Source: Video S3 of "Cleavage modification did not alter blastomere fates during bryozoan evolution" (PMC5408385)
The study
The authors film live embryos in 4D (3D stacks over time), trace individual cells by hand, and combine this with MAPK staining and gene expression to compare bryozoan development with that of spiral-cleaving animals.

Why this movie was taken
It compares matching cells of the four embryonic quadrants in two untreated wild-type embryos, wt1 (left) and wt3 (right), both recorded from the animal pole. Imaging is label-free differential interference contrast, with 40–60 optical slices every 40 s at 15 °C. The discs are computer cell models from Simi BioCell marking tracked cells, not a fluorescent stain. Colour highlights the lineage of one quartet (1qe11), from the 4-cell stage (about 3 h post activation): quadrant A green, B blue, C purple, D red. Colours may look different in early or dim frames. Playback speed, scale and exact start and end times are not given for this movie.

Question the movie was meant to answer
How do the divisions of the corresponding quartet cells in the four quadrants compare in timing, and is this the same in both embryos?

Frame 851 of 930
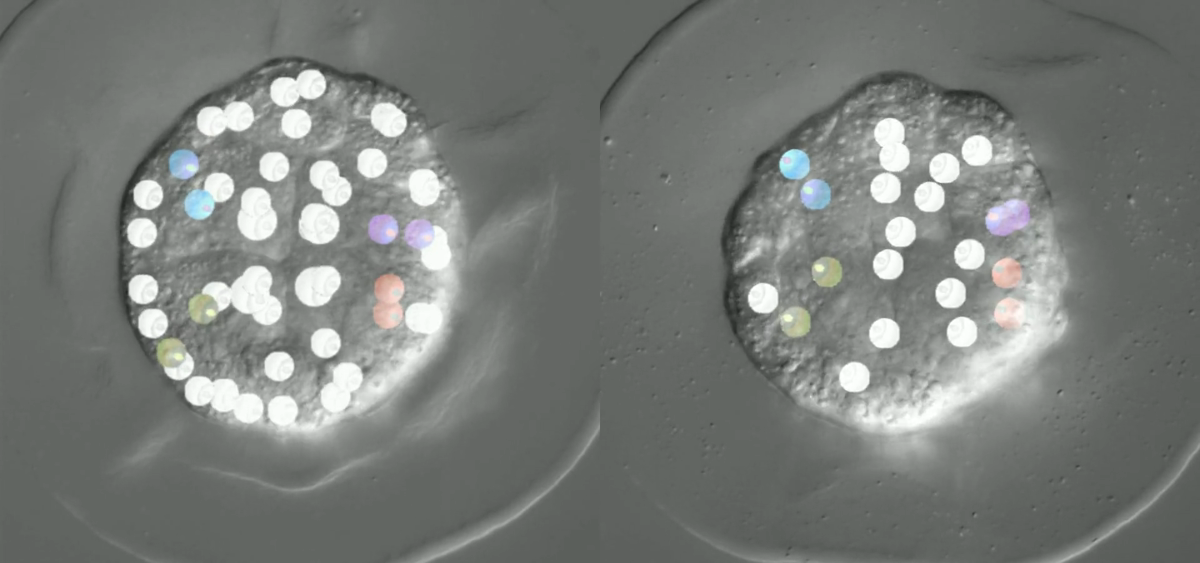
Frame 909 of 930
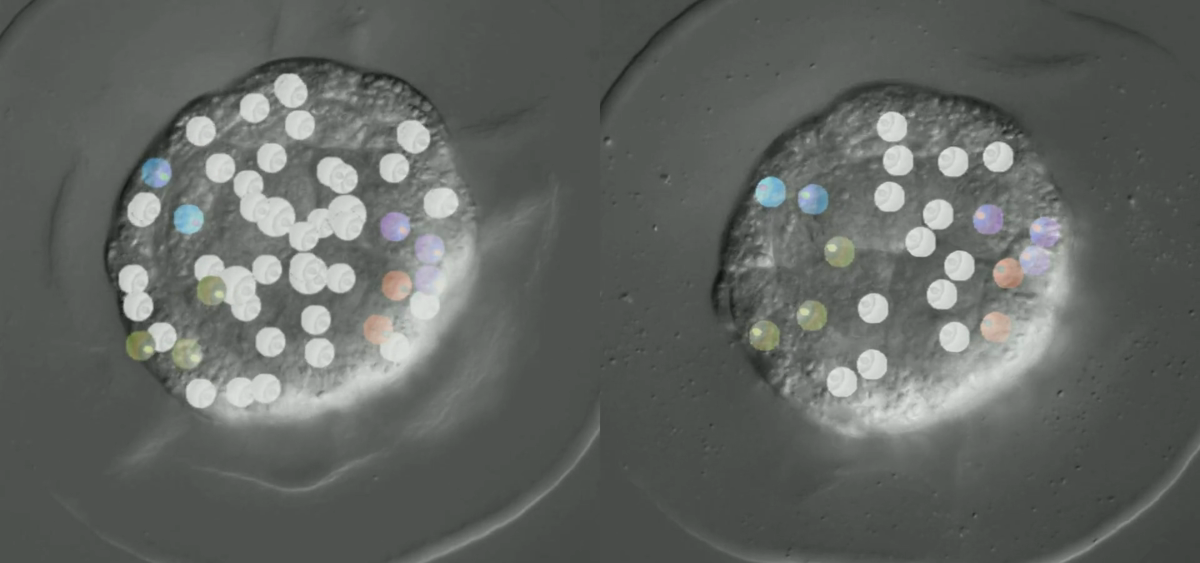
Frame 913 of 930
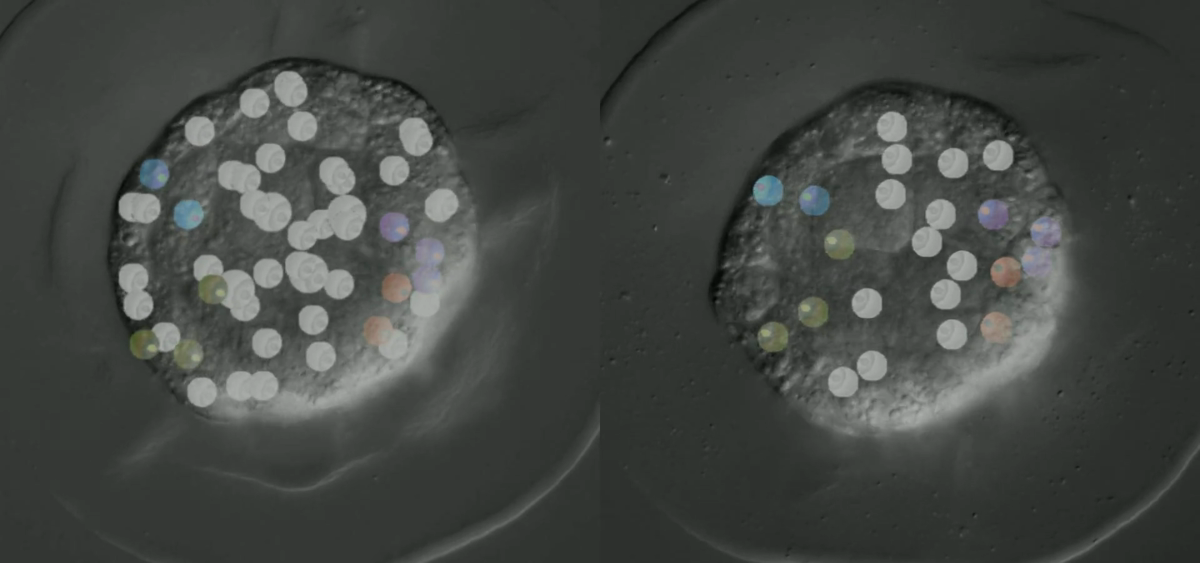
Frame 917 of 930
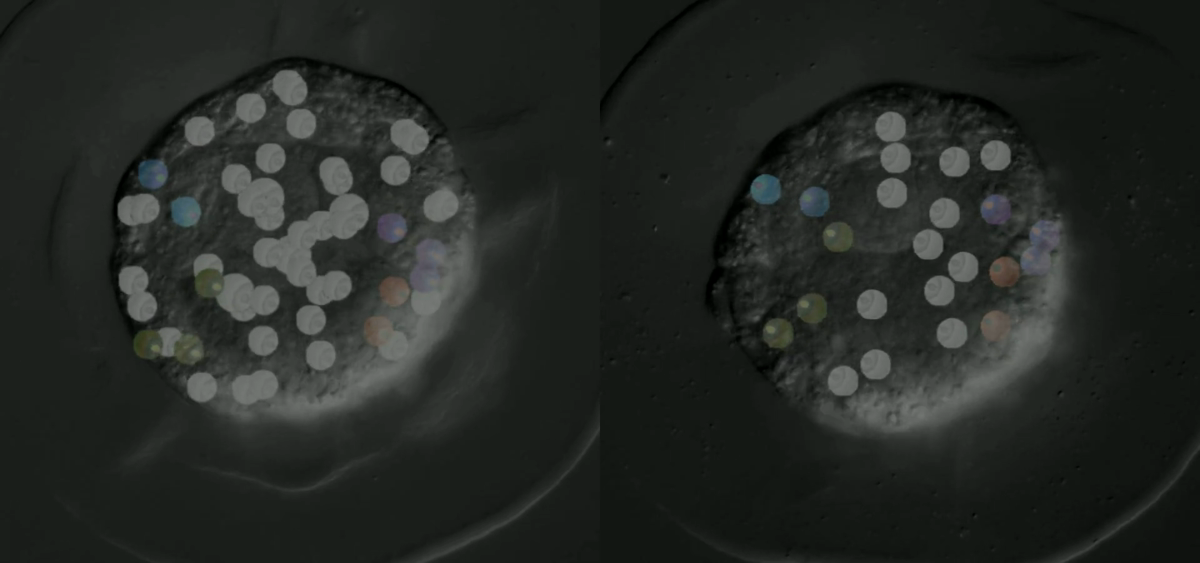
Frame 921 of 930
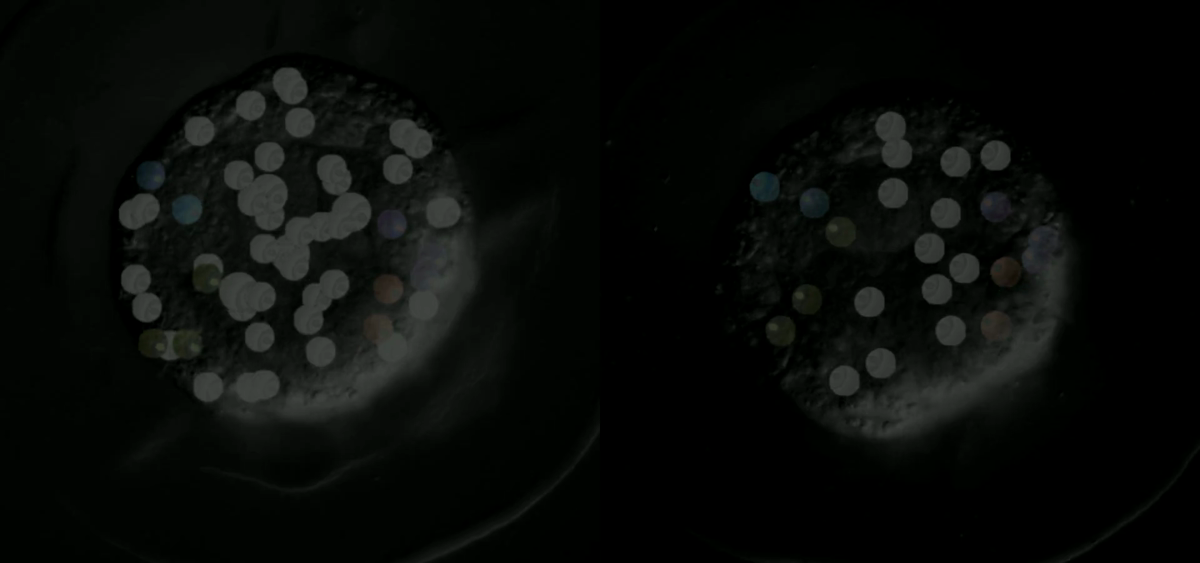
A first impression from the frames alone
The next round may show a bilateral pattern: opposite quadrants A and C divide while B and D do not. Seen: A and C reach three highlighted cells by 898 in both embryos, while B and D stay at two to the last readable frames. Established knowledge: in many spiral-cleaving animals the B and D quadrants lie near the midline and A and C lie to the sides. Inference: timing may change from an early AB-versus-CD pattern to one mirrored across a B-D plane, a possible early readout of the larval axis. D was born late, so B carries the argument. B's excess is still modest: it has waited at least about 180 min in wt1 and 173 min in wt3, against about 155-173 and 143-161 min for A.

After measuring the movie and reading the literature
B quadrant divides just after the movie ends
In two bryozoan embryos the left and right cells of one quartet divide before the front and back ones, but the front cell follows about 25-45 minutes later, just after the film ends, so "A and C divide, B and D do not" mostly reflects where the film was cut.

First, what could not be tested: there is no third embryo, D's cycle is known in one embryo only, and B's division in wt3 is read from a plot, not seen.

The observation holds in 2 of 2 embryos. A and C go from two to three highlighted cells: C at frame 869 and A at 889-891 in wt1, both at about 893-895 in wt3. B and D still have two at the last readable frames, 919-921.

The interpretation fails its own test. The first reader said B dividing minutes after the end would refute it. It does, in 2 of 2 embryos. Video S4 is the same wt1 recording and matches S3 in frame number. There a 1be11 daughter bulges and splits between frames 929 and 933, at the end of the 930-frame file. The authors' raw lineage plot gives 13.15 hpa for wt1 and 13.52 hpa for wt3, about frame 930. D comes last, at 14.79 hpa in wt1, because its parent divided about 2 h late, the paper's main point.

What remains is modest. First-daughter cycles in wt1 are C 147, A 162, B 187 and D 187 min; in wt3 C 154, A 157 and B 180. The excess of B, 23-40 min, is within the 25-55 min spreads plotted for 1qe12, where quadrant order changes between embryos. First daughters of 1qi11 show no such pattern: wt1 A, B and C agree within 4 min, and in wt3 A lags. Against this, B's second daughters are also late in wt1: 1bi11 takes 231 min against 149-177, and 1be11's is undivided at 15.7 hpa. A slower B is therefore possible.

Geometry argues against a mirror (inference). Across the B-D plane the outer cell of A faces the inner cell of C, so 1ae11 and 1ce11 are related by a half-turn. Of six mirror pairs, five differ by 26 min or more; wt3 1ce11/1ai11 (154/159) agrees.

The paper plots these divisions in Fig S1 without remark in the passages read; Fig 4 and Fig S3 stop before them. Bilateral division timing is known from Ilyanassa; the last-frame pitfall is described for Platynereis.

Verdict: for B, mainly an end-of-movie effect (about 85%). A small real lengthening in B and D is not excluded (about 20%), and its cause is untested. Times are read from a plotted image; in one check (wt1 A) plot and movie differ by 5 min.

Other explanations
1. Mirrored (bilateral) timing across the B-D plane, as first proposed. For: A and C are left and right and lead B in 2 of 2 embryos; one of six mirror pairs matches. Against: wrong partner cells; five of six mirror pairs differ; B divides minutes later. About 5%.
2. A real, small lengthening of the cycle in midline quadrants B and D. For: B and D both 187 against 147-162 min in wt1; B 180 against 154-157 in wt3; late second daughters in B in wt1. Against: n=2 for B and n=1 for D; excess within the spread seen in 1qe12; first daughters of 1qi11 do not show it (wt1 A/B/C 121/123/125, D 142; in wt3 A is slow, 159 against 124-131). About 20%; not exclusive of truncation.
3. A lengthening in B alone, fitting the late second daughters of both 1be11 and 1bi11 in wt1. Against: 1bi11 first daughters are on time in both embryos. Not separable from 2 with these data.
4. Missed or mis-tracked B division inside the movie. Against: the cell is seen rounding and splitting at about 931, and the wt3 plot agrees. About 3%.
5. Carry-over from B's parent dividing later: 12 frames (8 min) after A's in wt1, 4 frames (3 min) in wt3; explains only part.

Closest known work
PMC5408385 (source, opened in passages): same embryos and raw divisions; reports D-quadrant asynchrony, not the A/C-before-B order.
PMC2676505 (Ilyanassa lineage, opened in passages), the nearest: spiral pattern gives way to bilaterally symmetric mitotic timing and geometry; 1d is late and 1a12/1c12 differ from 1b12 in division orientation. Same idea in a snail. Left as new here: only the unremarked 23-40 min longer B cycle in two bryozoan embryos.
PMC6805352 (Platynereis episphere, opened in passages): bilateral founders come from corresponding or non-corresponding quadrant cells; it also describes the pitfall seen here, a division after the last frame mistaken for a real difference.

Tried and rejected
Automatic disc counts: bright DIC glare made C discs in both embryos and D discs in wt3 fuse or fade, so counts were read with the frames and area steps. wt4: tracks end at about 12.9 hpa. B in the unannotated DIC of wt3: not attempted beyond viewing, as cells are not identifiable in S2. Checking that Simi label '2' means outer (e): the late D division falls in 1d21 and the early one in 1d11, as the text requires for 1de11 and 1di12. Second daughters of A in wt1 and of most wt3 cells could not be read reliably from the crowded plot, so the comparison rests on first daughters.

